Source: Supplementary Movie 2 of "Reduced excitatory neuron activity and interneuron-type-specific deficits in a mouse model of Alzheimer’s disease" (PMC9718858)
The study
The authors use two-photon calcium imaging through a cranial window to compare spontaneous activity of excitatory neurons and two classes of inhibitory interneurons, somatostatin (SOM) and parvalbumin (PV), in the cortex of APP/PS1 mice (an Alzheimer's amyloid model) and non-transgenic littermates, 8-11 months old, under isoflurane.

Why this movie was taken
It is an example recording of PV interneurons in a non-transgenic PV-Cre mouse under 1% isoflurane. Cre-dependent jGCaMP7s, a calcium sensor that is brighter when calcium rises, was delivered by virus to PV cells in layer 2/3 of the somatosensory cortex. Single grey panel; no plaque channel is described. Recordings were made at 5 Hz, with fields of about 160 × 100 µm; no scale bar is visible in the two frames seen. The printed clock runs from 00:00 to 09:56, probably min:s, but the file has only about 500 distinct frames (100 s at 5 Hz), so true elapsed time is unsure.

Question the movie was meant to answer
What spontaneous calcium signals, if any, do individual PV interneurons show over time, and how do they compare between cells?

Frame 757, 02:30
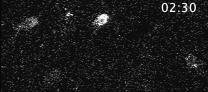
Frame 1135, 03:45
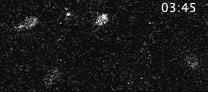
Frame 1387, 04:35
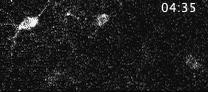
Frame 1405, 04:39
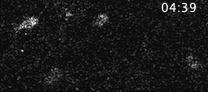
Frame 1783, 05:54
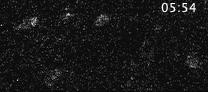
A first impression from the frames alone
Long plateaus of similar length in one PV cell, unlike the short bouts of its neighbour. Seen: the rounder cell stays near the signal ceiling from about 02:23 to 03:18 and from 06:30 to 07:22, so the two complete episodes each last close to 50-55 s. A third starts near 09:25 and is still high at 09:56. The tapered cell, under the same anaesthesia, mostly fires bouts of seconds. Known: some cortical and hippocampal interneurons can fire persistently for tens of seconds after enough spikes have accumulated (barrage firing), and slow network states also exist under isoflurane. Inference: the similar lengths hint at an intrinsic process that starts and then ends itself in this cell, rather than a passing input. Two complete episodes are few, and clipping can hide separate bursts.

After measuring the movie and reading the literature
One inhibitory cell stays bright for a minute
In one anaesthetised mouse, one of four labelled inhibitory nerve cells stayed calcium-bright for about a minute twice and for at least half a minute a third time; the episodes differ in shape, what starts and stops them is not shown, and the 50-second moving baseline used in the paper would flatten events this long.

What cannot be tested comes first: there are no spikes, voltage, network recording or second PV movie. Everything below rests on one of four labelled cells and three episodes in one mouse.

The round cell does hold high calcium for about a minute. The clock is true time. The soma is above half-maximum at 148-223 s, 395-455 s, and from 573 s to the end. There is no lateral drift. Most core pixels clip in the first two episodes, but the unclipped rim and dendrite repeat them. The tapered cell, about 70 um away, fires bouts of seconds.

Equal length is not secure. The rim gives 48 and 51 s, which favours the first reader, but the soma gives 75 and 60 s, or 84 and 66 s, and a high threshold splits both. Shapes differ: the first ramps, drops by 42% near 200 s and trails off; the second sags and jumps at 436 s with a tapered-cell burst; the third is lower and stepwise.

Is it self-timed or driven? Neither is shown. The round cell rose in 8 of 10 tapered bouts, so it receives shared events, and fast fluctuations follow the tapered cell in the second episode even without the 436 s jump (r = 0.45, p = 0.017). But this coupling is significant in only 1 of 3 episodes; the right-hand cell is raised in 1 of 3, and its link disappears without that episode (p = 0.32). Two of three onsets lie near a tapered bout, which chance gives 25% of the time. Known barrage firing follows hundreds of spikes, and no large event precedes the first two episodes. My best guess, about 50%, is slowly varying drive to this cell, possibly prolonged by slow calcium clearance; intrinsic barrage firing is about 15%.

No other movie shows a clear counterpart (0 of 3), but none images PV cells.

The paper plots the third episode in Fig 2b without comment. By landmark matching, trace 2 is from 500-600 s and trace 1 from 400-500 s, so they are apparently not simultaneous. The final fall in trace 2 comes from the moving baseline; the movie stays bright. Simulating the stated 50 s baseline cuts plateau dF/F from 2.7 to below 0.9, and time above 100% in the 400-500 s segment from 66 to 15 s. This is shown for one cell and inferred for others; I used 1 Hz display-clipped data, and whether group results change is unknown. Supplementary Figs 6-7 and Fig 4 report only rates and correlations.

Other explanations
1. Intrinsic self-terminating (barrage) firing, about 15%. For: confined to 1 of 4 cells; P1 starts without a visible bout in any other cell; tens of seconds is a known barrage scale; rim half-max 48 and 51 s. Against: barrage is reported after hundreds to over 1,000 evoked spikes, yet the round cell averaged 52, max 71, over 60-140 s and max 82 over 290-388 s, with no large event first (small events at 20 and 50 s earlier); FS barrages averaged 9.8 s, in slices; shapes unequal. Slow ramps could themselves be accumulating spikes, so not excluded.
2. Slow calcium clearance, high sensor load or poor cell health, about 25%, alone or prolonging other causes. For: slow offsets (rim tau 9-20 s versus 3-7 s in the tapered cell); reviewer concern about filled nuclei and toxicity. Against: returns to quiet level, 42% fall around 200 s, small-event tau about 8 s.
3. Off-target cell: 14% of labelled cells were PV-negative. Cuts across the others; unresolvable here.
4. Clipping, focus or display as sole cause, under 5%: rim and dendrite agree; drift nil.
5. Glia, about 3%: neuronal dendrites, Cre-dependent.

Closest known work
Nearest: PMC3952511 (opened, passages). Barrage firing of cortical interneurons; induced in vivo in S1 neurogliaform cells under urethane, 35.7 +/- 10.9 s; fast-spiking cells in piriform slices 23% of cells, 9.8 +/- 2.3 s. Same: superficial cortical interneurons, tens of seconds, anaesthetised S1. Differs: evoked by current and patch-recorded; FS only in slices.
PMC11069434 (opened, passages): neocortical PV cells incl. S1 barrel field fire ectopic barrages of several seconds after about 1,000 evoked spikes, slices.
PMC6194108 (opened, passages): hippocampal NPY-cell barrages, mean 33 s, range few s to over 1 min, astrocyte-dependent, slices.
PMC6509281 (opened, passages): thalamic input drives S1 PV cells in down states under urethane; sub-second scale.
PMC3240177 (search abstract only).
Left as new: only the description of three spontaneous, 0.5-1.2 min calcium episodes in 1 PV-Cre cell in vivo, one of which the source already plots; no mechanism. No printed match in 7 PMC title/abstract searches, which is a limited search.

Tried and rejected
Rejected: saturation alone (rim, dendrite), lateral drift, duplicated frames, wrong clock, sensor decay alone, whole-field drive. Came out against my own reading: tapered coupling significant in 1 of 3 plateaus; onset coincidence 2 of 3, chance 0.25; right-hand-cell link lost without plateau 1 (p=0.32); right cell raised in 1 of 3. Corrected from my first draft: cell spacing is about 70 um, not 30; shared drive is not shown to start plateaus. Not possible: raw unclipped data, LFP, cell-attached recording, marker staining, a second PV movie, group re-analysis.

